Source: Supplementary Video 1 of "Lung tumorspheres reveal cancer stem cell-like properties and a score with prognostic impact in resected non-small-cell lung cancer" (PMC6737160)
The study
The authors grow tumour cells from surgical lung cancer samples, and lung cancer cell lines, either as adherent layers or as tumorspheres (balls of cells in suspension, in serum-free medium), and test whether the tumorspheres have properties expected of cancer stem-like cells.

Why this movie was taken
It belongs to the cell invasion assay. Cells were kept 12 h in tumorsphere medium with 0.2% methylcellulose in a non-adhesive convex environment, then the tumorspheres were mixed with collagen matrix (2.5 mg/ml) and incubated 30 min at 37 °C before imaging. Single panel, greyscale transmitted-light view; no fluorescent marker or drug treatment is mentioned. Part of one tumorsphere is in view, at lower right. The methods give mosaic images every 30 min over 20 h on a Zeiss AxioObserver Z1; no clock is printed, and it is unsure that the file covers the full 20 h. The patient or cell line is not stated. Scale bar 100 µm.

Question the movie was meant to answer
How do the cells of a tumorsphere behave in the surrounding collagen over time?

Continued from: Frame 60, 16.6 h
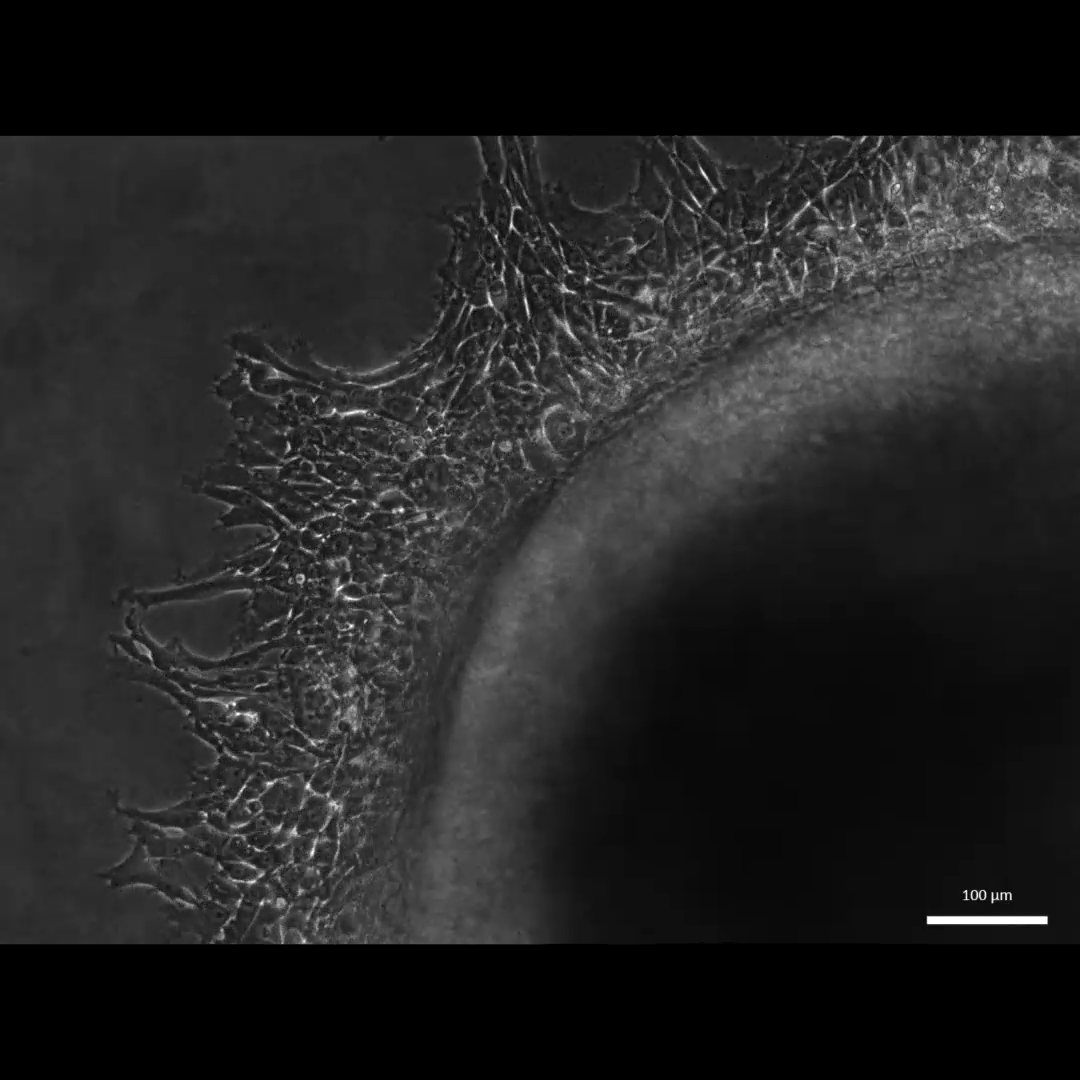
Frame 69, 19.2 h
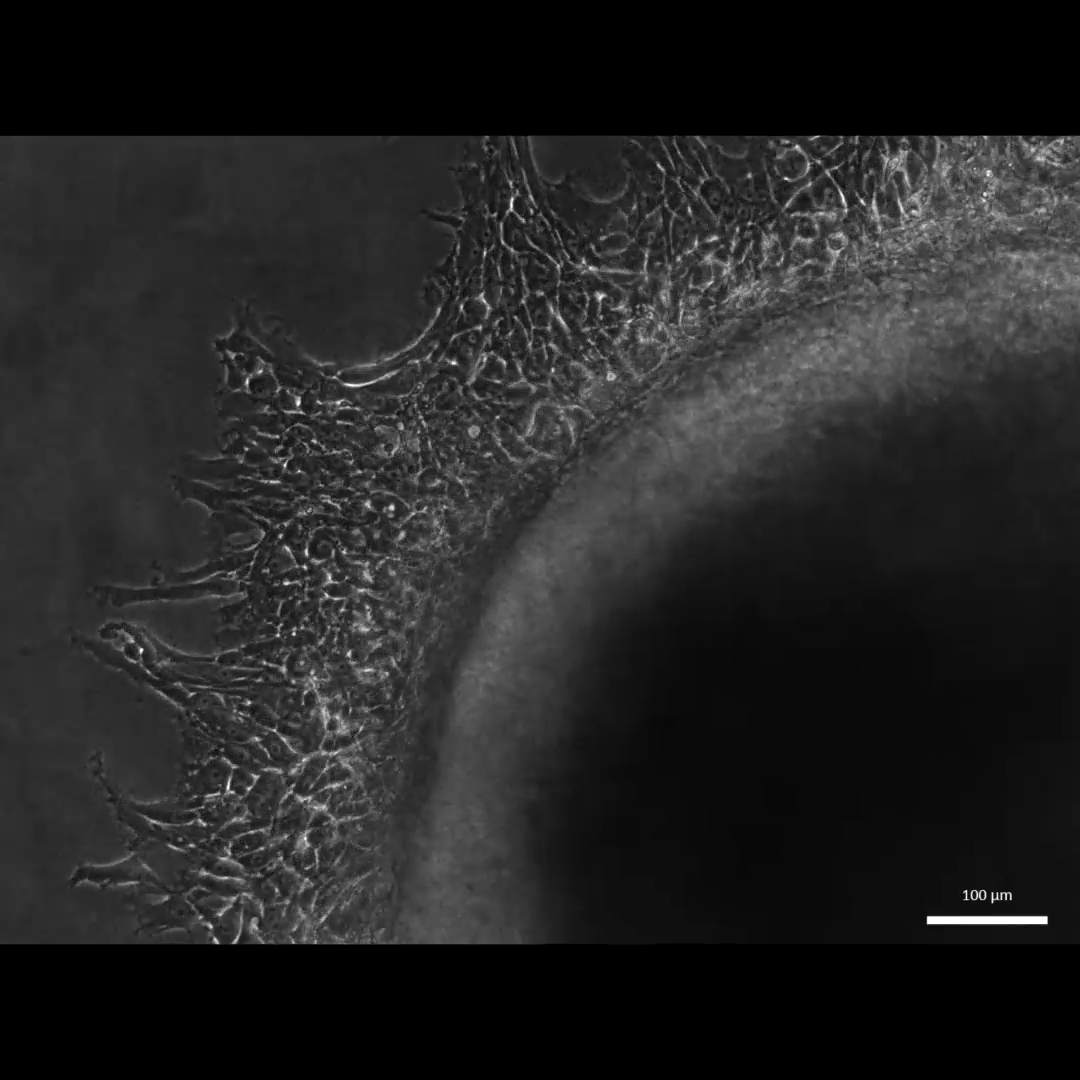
The tumour cells now advance along most of the flank at once, the front's mean edge gaining about 23 µm, near 9 µm per hour. The slender spike turns and reaches about 30 µm farther, mostly by 18.0 h, the lowest leader gains about 25 µm, and the two converging strands gain 20-30 µm. Those two seem to stay joined by a thin arm until 18.6 h but are clearly apart by 19.2 h, with the arm folded back onto the broad strand, so the bay reopens and the bridge did not last. The shoulder strand's main tip hardly moves but puts out thin spikes about 20-25 µm long, while the tall outgrowth extends a side spike into its bay, so leader activity can probably begin on a strand's flank too.

Deep in the fringe, a round body near the rim moves outward by about 30 µm, near 12 µm per hour. Staying round throughout makes it a probable passenger, so it suggests that the tissue behind the leaders flows outward with them. The remains of the cell that had collapsed behind the broad strand scatter into small bright pieces, which supports death. The large cell keeps a visible nucleus and shows no division. The sphere's edge creeps out only about 6 µm. I still see no clear detachment, so attached, collective invasion remains the best reading.

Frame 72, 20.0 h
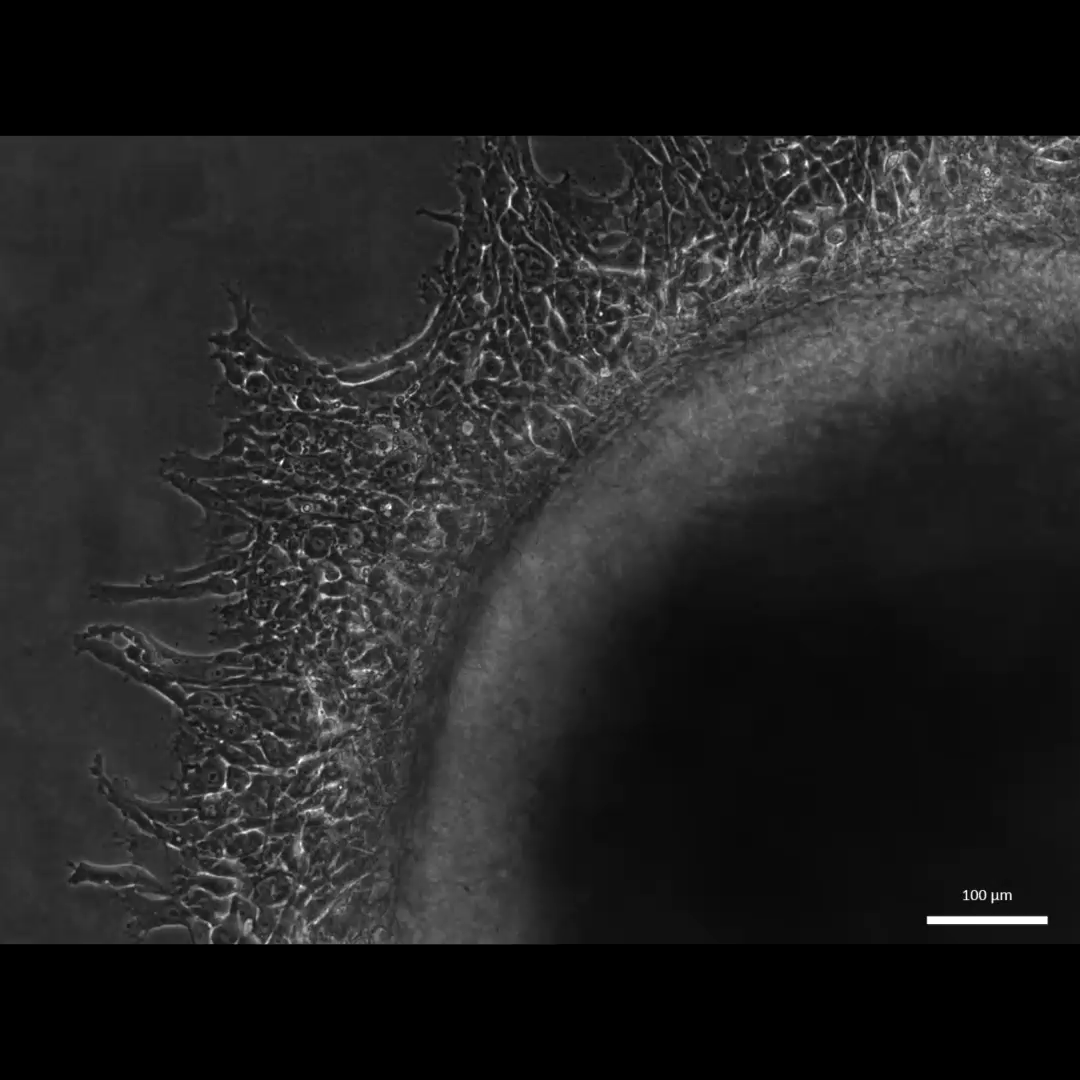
The tumour cells' foremost points mostly hold while the tissue behind keeps flowing outward. This is too short a span to call a change of phase, since brief pauses also occurred while the front was gaining ground overall. The slender spike and the lowest flank leader barely move, and the upper flank strand holds. The broad strand gains nothing at its foremost point, but its pointed end becomes blunt as cell material fills in alongside, probably because trailing protrusions reach adhesions already laid down. Higher up, the next strand toward the shoulder gains about 10 µm, and the shoulder strand's thin tips about 10-15 µm.

The fringe as a whole moves outward by about 3 µm, close to its usual pace, so this flow does not depend on leaders surging. Deep in the fringe, the round passenger moves out about 5 µm, roughly half its speed of the previous hours, so a single body is a poorer guide than the tissue around it. The rim moves only a micrometre or two. The large cell beside it still shows one nucleus, and its sides are now drawn into straighter edges.

Across the movie, I see no cell clearly detach: invasion looks collective, though growth along the dish surface remains possible, and stemness is not tested here.

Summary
Lung tumour cells leave the sphere as an attached, leader-led sheet. Leaders extend processes, probably by actin-driven protrusion and adhesion; contraction and follower movement then bring tissue up behind them. At 0.0 h a fringe already surrounds the visible rim. Individual leaders advance in bursts (tall outgrowth at 3.7-5.1 h, slender spike near 10 h), slip, retract and are overtaken, yet the front as a whole advances fairly steadily: slowest around 8.5 h (about 4 µm per hour), fastest around 18 h (about 9). Flank tips end roughly 110-150 µm farther out, averaging about 6 µm per hour, and the flank fringe roughly doubles in depth. Shoulder cells change from a mesh into rows converging on the tall outgrowth by 11.0 h. The sphere's edge also creeps outward by about 40-60 µm, slowing from about 5 to 2 µm per hour. The motion is radial, not a field shift, so the sphere probably flattens or feeds cells into the fringe. Some cells round transiently: one (12.4-13.8 h) probably divides, while another (15.2-16.6 h) collapses and fragments, so division and death both probably occur.

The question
The movie answers this partly. Tumorsphere cells spread outward persistently and collectively, led by branched, pointed cells; comparing 0.0, 11.0 and 20.0 h shows this best. I saw no clear detachment, although single cells could be missed outside the focal plane or field.

It does not establish that the cells penetrate collagen. Fibres, their degradation and depth are not visible, and the sharp, flat fringe could partly lie on the dish surface. The onset was probably missed, since outgrowth is advanced at 0.0 h. The file holds only 31 distinct time points; at the stated 30 min spacing they would span 15 h, making every rate here about a third higher. With one partial sphere, no adherent-cell comparison and no marker, the movie cannot show greater invasiveness or stemness.

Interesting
First, elongated cells line a smooth concave bay between the shoulder strand and tall outgrowth (11.0-20.0 h), and its deepest edge advances only about 20 µm. This could be a contractile multicellular cable that restrains the front. I am moderately confident of tension, less so of a cable. Laser cutting, phospho-myosin staining or ROCK inhibition would test it.

Second, the fringe flows outward at a nearly constant 4 µm per hour whether leaders surge or stall, and speed rises outward: slow inside the sphere, faster at the rim, faster again in the fringe. Stretching of this kind fits a sheet pulled by its outer cells, or spreading and thinning, better than simple pushing from the sphere, though cells rising into focus could contribute. Confidence is moderate. Nuclear tracking with traction mapping, with and without blocked division, would separate push from pull.

Third, a large cell about 40 µm across becomes distinct beside the rim by 15.2 h. With a single nucleus that looks no larger than its neighbours', it may simply be spread flat; polyploidy or engulfment is less likely but not excluded. Confidence is low. DNA and membrane labels with confocal imaging would distinguish these.

